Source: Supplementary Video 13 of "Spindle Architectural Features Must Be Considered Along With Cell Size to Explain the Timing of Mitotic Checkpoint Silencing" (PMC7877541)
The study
The authors made tetraploid (4N) clones from human DLD-1 colorectal cancer cells and RPE-1 cells by blocking cytokinesis with dihydrocytochalasin B and growing up single cells. They compare cell size, spindle dimensions and timing of mitosis between the clones and their parental cells.

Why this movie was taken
It is the example for one 4N DLD-1 clone, called S2, in a set with one movie each for the parental cells and four 4N clones. No drug is described for this movie. Live-cell phase contrast, 20X objective, no fluorescent marker; single panel, with neighbouring cells in view. Yellow arrowheads mark the cell to follow in the opening and closing frames. One image every 3 min; the printed clock runs from -21 to 135 min, with 0 min set by the authors at cell rounding. Played at 10 frames per second. Scale bar 25 µm.

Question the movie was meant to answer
How do the shape and appearance of the marked cell change as it goes through mitosis, and when does each change happen on the printed clock?

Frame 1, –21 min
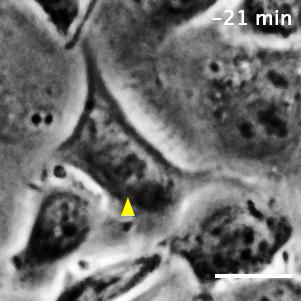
The marked cell is a tetraploid DLD-1 colorectal cancer cell, still attached and spread among its neighbours before division. An ancestor failed cytokinesis and kept the chromosomes meant for both of its daughters, so this cell should have to align and divide roughly twice the usual number. In cultured epithelial cells, mitotic entry normally loosens focal adhesions while cortical actomyosin tension and osmotic pressure round the cell up, making room for the spindle. The spindle checkpoint then holds off anaphase until kinetochores are attached, after which a contractile ring splits the cell and the daughters respread. The movie tests how this sequence and its timing run when the chromosome load is doubled. With no fluorescent marker, contrast comes from differences in optical thickness and density, so spindle microtubules can only be inferred.

At –21 min the cell has not rounded: it is wedged between larger, flatter neighbours, tapering into a long, thin extension, with no bright halo wrapping a sphere. Its mottled body and the dense dark mass near the arrowhead probably reflect nuclear material and crowded organelles, but a nuclear boundary is not clear. It is therefore probably in G2 or early prophase; the authors' clock, more than this image, says that entry is near.

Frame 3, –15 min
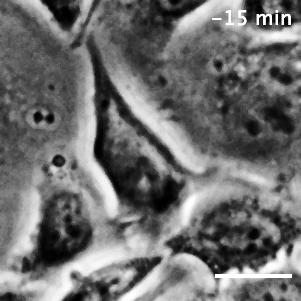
The marked cell has begun to pull in its margins: between –18 and –15 min it withdraws the side corner it had wedged between the large neighbour and the small dark cell. That corner is barely changed at –18 min, so most of the retraction fits within a single 3-min interval. The flank is now a smooth, dark edge with a continuous bright halo, which suggests a thicker, steeper cell side. Loss of adhesion at that corner plus actomyosin tension could do this, as in early mitotic rounding, though ordinary motility or pressure from the neighbour would look similar.

Retraction is uneven. The long, thin extension still reaches between the neighbours, so adhesion there probably persists, and the cell is a narrow wedge rather than a sphere. Its wider end has darkened, consistent with cytoplasm and organelles piling up as the cell thickens. The nuclear boundary remains unclear, so I cannot tell whether chromosomes are condensing.

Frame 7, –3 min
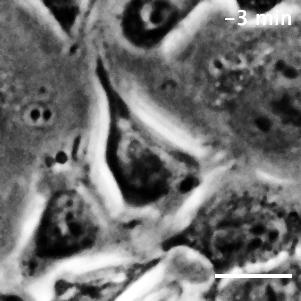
The marked cell is letting go of its last long attachment and drawing cytoplasm into a thicker body, so mitotic rounding is now well under way. The extension thins from about –9 min, but its tip holds until –6 min, then retreats roughly 7 µm within one 3-min interval. That fits a lasting adhesion giving way under cortical tension, though neither is seen directly. The cell is still a teardrop rather than a sphere at –3 min.

Inside, three round, dark bodies resemble the nucleoli of neighbouring cells at –12 min, blur at –9 min and are lost in a coarse, dark, mottled mass by –3 min. This suggests nucleolar disassembly and chromosome condensation in prophase, but cell thickening or a focus shift could also hide them.

The dark material at the wider end separates into a small compact body beside the main mass, so the earlier suggestion that it was nuclear looks doubtful; it may be a cytoplasmic lobe or vesicle.

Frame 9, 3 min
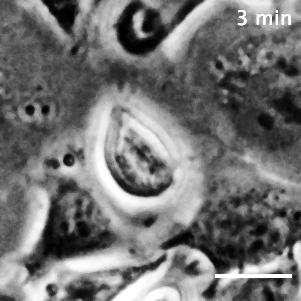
The marked cell completes most of its rounding here. Its long extension collapses about 15 µm between –3 and 0 min, roughly twice the previous step, then the tip moves only about 2 µm more by 3 min. A fast recoil that then slows fits final adhesions failing under cortical tension. The opposite corner also draws in, and a continuous halo now surrounds a thick, smooth teardrop about 32 by 20 µm, not yet a sphere. The authors' zero therefore marks the end of the large retraction, while shape refinement continues.

Inside, the dark mass resolves by 0 min into coarse clumps, which by 3 min lie in irregular, elongated groups with no single plate. These are probably condensed chromosomes in late prophase or prometaphase, though nuclear envelope breakdown cannot be timed without a visible boundary. The compact dark body merges with the dark rim at 0 min and is no longer separate at 3 min, favouring a cytoplasmic lobe drawn back into the cell.

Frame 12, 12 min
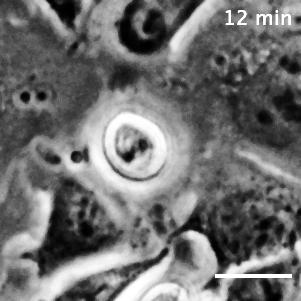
The marked cell finishes rounding and moves into what is probably prometaphase, gathering its chromosomes toward the middle. The teardrop tip is blunted by 6 min and almost gone by 9 min, and most of the shortening falls between those two frames. By 12 min the outline is nearly circular, about 22 by 20 µm, so near-spherical shape comes roughly 9–12 min after the authors' zero. Length is lost with little change in width, so the cell has probably gained height as cortical tension and internal pressure even out its shape. The broad bright ring inside the edge fits refraction by its steep sides.

The dark clumps lie in two groups flanking a paler zone at 6 min, form curved masses at 9 min, and draw into a short, irregular oblique band by 12 min. Spindle-driven congression is the likely cause, although tumbling or a focus change could contribute. The band is too uneven to call a metaphase plate.

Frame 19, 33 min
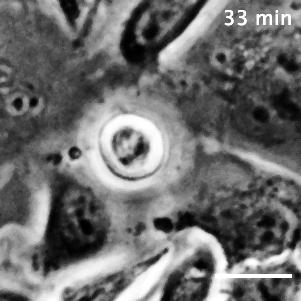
The marked cell holds its mitotic sphere while its chromosomes gather into a plate-like array, probably passing from prometaphase to metaphase. The uneven clumps of 12 min join into an oblique bar by 15–21 min, which is straightest and cleanest at 24 min and keeps roughly the same tilt through 33 min. Such persistence supports spindle-driven alignment over the tumbling or focus change considered earlier. The paler area beside the bar could be spindle, which excludes larger organelles, but the microtubules are not visible.

Alignment may not stay that clean. From 27 min the bar thickens toward one end and dark material collects on the far side of the pale area, facing the bar, and is prominent at 30–33 min. It may be chromosomes off the plate, organelles gathering around a pole, or a spindle starting to tilt, so complete alignment is not established. The bar does not split and the cell does not elongate or furrow, consistent with the spindle checkpoint still restraining anaphase; a doubled chromosome load could prolong this, but one cell cannot show that.

The outline becomes slightly rounder, about 21 µm across, and stays steady while neighbours keep reshaping, as expected if cortical tension and internal pressure remain balanced.

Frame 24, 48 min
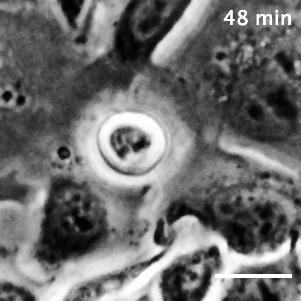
The marked cell remains in its mitotic sphere, with no sign yet that it has entered anaphase, while the chromosome array it had built changes its appearance. The oblique bar persists through 42 min, uneven and thicker at one end, then is lost within one 3-min interval: at 45 min a dark mass faces a thinner curved strand across a paler centre, and by 48 min there are separate clumps with an arc beside them.

Two of the clumps lie roughly along the former bar, with the gap interrupting its length. Sister chromatids separating would instead give two parallel plates moving apart across it. More likely the spindle has tilted or rotated, showing the plate obliquely; in the authors' parental DLD-1 example the bar also fades and returns before anaphase, so this need not reflect a doubled genome. Some chromosomes may instead be unaligned. A multipolar spindle, common in the first divisions after tetraploidization, is also possible, but tetraploid clones typically regain a normal centrosome number [PMC7250578], which makes it less likely; the poles are invisible here.

The outline stays near 20–22 µm, without a furrow or clear elongation, although neighbours keep reshaping. A tilt would leave the plate intact, so its stability cannot be judged from this change.

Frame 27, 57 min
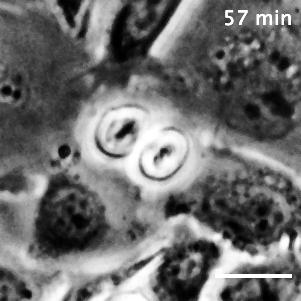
The marked cell goes through anaphase and furrows into two. At 51 min its chromosomes are still a blurred, curved mass in a round cell. By 54 min a thick dark mass and a thinner curved band face each other about 10 µm apart across a paler, faintly striated centre, and the cell is slightly ovoid along that axis. The spindle checkpoint was therefore probably satisfied around 48–54 min, letting separase cut cohesin.

Between 54 and 57 min a furrow, presumably driven by a RhoA-dependent actomyosin ring, pinches the cell into two similar lobes about 16 µm wide. Each holds a dark bar across the division axis, with the bars about 14 µm apart. Abscission cannot be judged, and the thinner bar may reflect tilt or focus rather than less chromatin.

Two lobes and two bars make the multipolar spindle raised at 48 min unlikely. The bars roughly parallel the earlier one, supporting it as a plate that later tilted or loosened.

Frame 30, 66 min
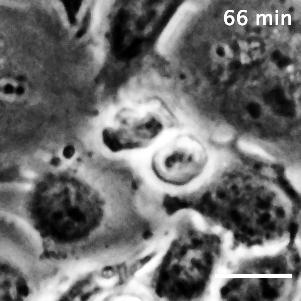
The two daughters behave differently just after furrowing: the first daughter's surface becomes unstable, while its sister stays closer to a sphere. By 60 min the first has lost its even bright rim. Its darker contents are pulled into an angular body with a dark corner on one flank, while pale, thin-edged lobes swell from the opposite flank, with a rounded pocket between them at 63 min. At 66 min the dark body is about 20 µm long, but the pale lobes still belong to the cell, so this need not be flattening or respreading. Blebbing under uneven cortical tension is more likely. In HeLa cells, blebs during division are largely confined to the poles, where the cortex softens [PMC8065111]; these lie beside the division axis, so local adhesion or contact with neighbours may have set their place.

The sister bulges on the corresponding flank at 60 min, but is nearly round again by 63 min and about 17 µm across at 66 min.

Its chromatin changes from a dense crescent to a lumpy band between 63 and 66 min, which fits telophase decondensation, though tilt or focus could contribute. No nuclear envelope is discernible. The daughters remain adjacent, and abscission cannot be judged.

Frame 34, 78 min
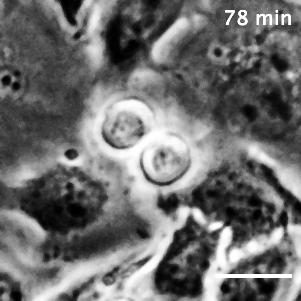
Both daughters are now compact spheres about 16 µm across, as the first daughter's cortex recovers from its irregular phase. It draws in its long axis by 69 min as its pale lobes merge into one bright rim, is blunt and ovoid by 72 min and nearly circular by 75–78 min, while its dark corner shrinks to a rim and then evens out. This rapid recovery supports a cortex that was briefly unstable after furrowing, with uneven actomyosin tension and blebbing squeezing cytoplasm to one side before tension evened out, though a short-lived attachment that failed would look similar.

The sister stays round, and its lumpy chromatin band fades from 69 min into a paler, grainy interior with a few small dark spots by 78 min. The first daughter reaches a similar texture. This supports telophase chromatin decondensation in both. The spots could be re-forming nucleoli or residual chromatin, and no nuclear envelope is resolved. The daughters remain pressed together, so abscission still cannot be timed, and respreading has yet to begin.

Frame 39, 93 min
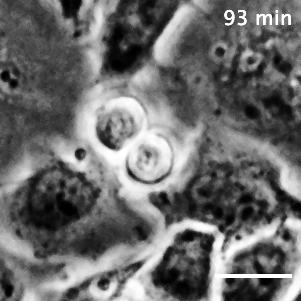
The daughters stay in a rounded, post-mitotic state, about 36 min after furrowing was first seen, and draw closer together instead of spreading. Their centres stay about 17 µm apart through 87 min, then close to roughly 15 µm by 93 min, with most of the approach between 87 and 90 min. The sister moves most. New cell-cell adhesion, a shortening intercellular bridge or crowding could pull or push them together; the neighbour beside the sister is flattening and advancing toward them. No bridge is visible, so abscission remains untimed.

Both keep steep, bright edges at about 15–17 µm, so cortical tension probably still outweighs substrate adhesion. The first daughter's contents become uneven, with dark material along one side from 84 min and coarse strands by 93 min. The sister stays paler, with a small dark spot near its centre. These fit nuclei re-forming among crowded organelles, the spot perhaps a nucleolus, but tilt or focus could mimic this and neither nuclear envelope is clear.

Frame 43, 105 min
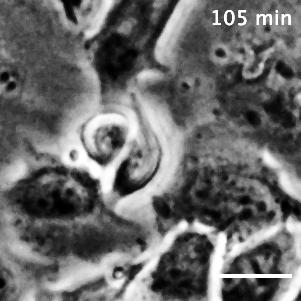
The sister daughter now starts to respread, about 40 min after furrowing, and it does so ahead of the first daughter. From a 16 µm sphere it develops a dark bulge on one flank, beside the line joining the two daughters, by 96 min. By 99 min this is a broad, dark corner, and a thin process is emerging on roughly the opposite side, passing the first daughter's flank; by 105 min it reaches about 15 µm toward the neighbour beyond. The sister is therefore lengthening roughly across the division axis, alongside the first daughter rather than away from it. Growth at both ends over successive frames makes this more convincing as respreading than the first daughter's brief angular phase near 60–66 min. Actin-driven protrusion and new adhesions, as cortical tension falls, are the likely cause, though the process could follow old retraction fibres or be pulled out by a moving neighbour.

The first daughter tapers toward the same flank as its sister's bulge and shifts about 6–7 µm, but keeps its bright rim, so it is still thick. Two small dark spots in the sister at 105 min may be nucleoli. No bridge is resolved, so abscission remains untimed.

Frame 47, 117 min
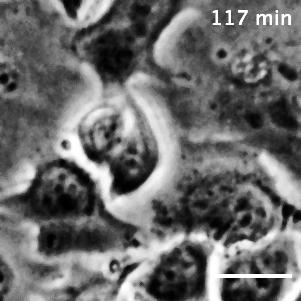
Both daughters are now leaving the rounded state, and the first has begun the thinning that its sister started earlier. Its bright ring holds through 108 min, fades from 111 min and is a thin remnant by 117 min, exposing coarse dark strands and spots. Falling cortical tension and returning adhesion would lower its steep sides, although its footprint barely grows.

The sister's thin process becomes a broader wedge by 111–114 min, so cytoplasm has probably moved into it, favouring real spreading over a passively pulled fibre. Its dark spots persist beside a pale patch, consistent with nucleoli in a re-forming nucleus, but no envelope is clear.

The bright cleft between the daughters narrows from 111 min and is largely gone by 117 min. New cell-cell adhesion, probably cadherin-based, plus flattening or overlap is likely. Furrow regression cannot be excluded, though the outline keeps a notch between two lobes. Meanwhile, the neighbour beside them withdraws its thin sheet, showing continued motility around the pair.

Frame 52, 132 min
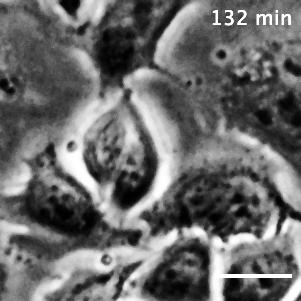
Both daughters are now re-establishing an elongated interphase-like shape, with the first catching up with its sister about 75 min after furrowing. The first daughter's remnant ring fades through about 126 min as it lengthens from roughly 20 to 26 µm, tapering at both ends, while its width changes little. Its dark contents become streaks along the long axis. Adhesion and cytoskeletal polarity are probably replacing cortical tension, although crowding between neighbours could also mould the pair. Broad halos along their outer flanks show that they remain thick.

The sister keeps its slender reach toward the neighbour and pushes its dark, blunt end about 5 µm outward. Discrete dark spots inside support re-forming nucleoli, but no nuclear envelope is clear.

A pale strip between the daughters and a cleft between their blunt ends, which deepens by 126 min and is still there at 132 min, make the furrow regression considered at 117 min less likely; side-by-side adhesion fits better. A midbody is not resolved, so abscission remains untimed.

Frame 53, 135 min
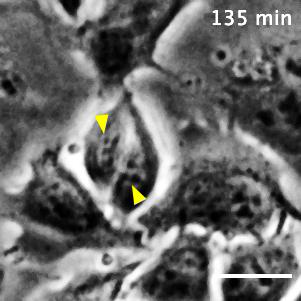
Both daughters hold the elongated, side-by-side form they had reached, with little further spreading in these last 3 min. The sister's blunt end may advance by 1–2 µm, too little to count as an event. The pale strip between them and the notch at their lower ends persist, and the authors' arrowheads mark one cell each, so two daughters remain the best reading and furrow regression less likely still. Abscission stays untimed, as no midbody is resolved.

Dark spots persist in both, fitting nucleoli in re-forming nuclei, though neither envelope is clear. Broad outer halos show that both cells are still thick 78 min after furrowing, so respreading is incomplete. Neighbours appear to narrow the pale gap beneath the pair, so crowding may be limiting it.

On the printed clock, then, this cell was nearly spherical by 9–12 min, probably entered anaphase around 51–54 min, furrowed by 57 min, and respread only after about 96 min. Attributing any of this timing to tetraploidy needs the parental comparison.

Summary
A tetraploid DLD-1 cell dismantles its attachments, rounds up, aligns its chromosomes, splits in two and rebuilds adhesion. It withdrew one corner between –18 and –15 min, then its long extension between –6 and 0 min, probably as cortical tension overcame failing adhesions. It was nearly spherical by 9–12 min. Coarse chromatin clumps gathered into an oblique bar by 15–21 min, straightest at 24 min, consistent with spindle-driven congression; dark material faced it from 27 min. The bar persisted through 42 min, then broke up or tilted at 45–48 min. Facing chromatin bands at 54 min indicate anaphase, and a furrow had formed by 57 min, presumably through an actomyosin ring. One daughter bulged and turned angular at 60–66 min, but both were spherical by 78 min as their chromatin became diffuse. The sister respread from 96 min, lengthening across the division axis, and the first daughter thinned from 111 min. By 135 min they lay elongated side by side, still thick. Spindle, cohesin and checkpoint activity were not visible.

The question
The movie answers this clearly for shape and partly for internal events. The wedge-shaped cell (–21 min) became a thick teardrop by 0–3 min and a sphere by 9–12 min, so the authors' zero falls within rounding. Chromatin formed a bar by 15–21 min, separated into facing bands by 54 min and lay in two furrowed lobes at 57 min. Zero to visible anaphase therefore took about 51–54 min, and zero to furrowing about 54–57 min, given 3-min sampling. Lasting respreading began around 96 min and was incomplete at 135 min. In the authors' parental example a furrow is present by 36 min and both daughters are respreading by about 57 min, so this cell was slower at both steps. However, two other 4N examples, L1 and L2, furrow by 42 and 48 min from a zero at which they are still spread, so the zeros are not the same stage. Envelope breakdown, complete alignment and abscission could not be timed. One cell cannot show a ploidy effect.

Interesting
1. The chromatin bar lost its shape at 45–48 min, shortly before anaphase. The spindle may have rotated, or alignment may have been unstable under the doubled chromosome load. The parental example's bar also fades (18–21 min) and returns, which favours rotation and argues against a purely tetraploid effect. I am confident of the change, not its cause. Three-dimensional imaging of H2B, tubulin and centrosomes in parental and 4N cells would separate these.

2. One daughter threw out pale lobes and became angular at 60–66 min, then rounded again. This suggests uneven cortical tension and blebbing rather than failed respreading (moderate confidence). A neighbouring cell in the parental movie also has a daughter that turns angular soon after furrowing, so irregular shape there is not special to 4N cells; the return to a sphere is the unusual part. Myosin and membrane reporters, with traction measurements, could test it.

3. Both daughters elongated side by side rather than along their division axis. The sister's process at 105 min pointed back toward the side where its mother's extension had lain, but ended well short of that old tip. Old retraction fibres, adhesive traces or the shape of the gap between neighbours might guide this (low confidence, since neighbours moved). Daughters in the 4N L2 example also end side by side in a crowded gap, which fits crowding. Membrane and integrin imaging, comparing crowded and isolated cells or micropatterns, would distinguish them.

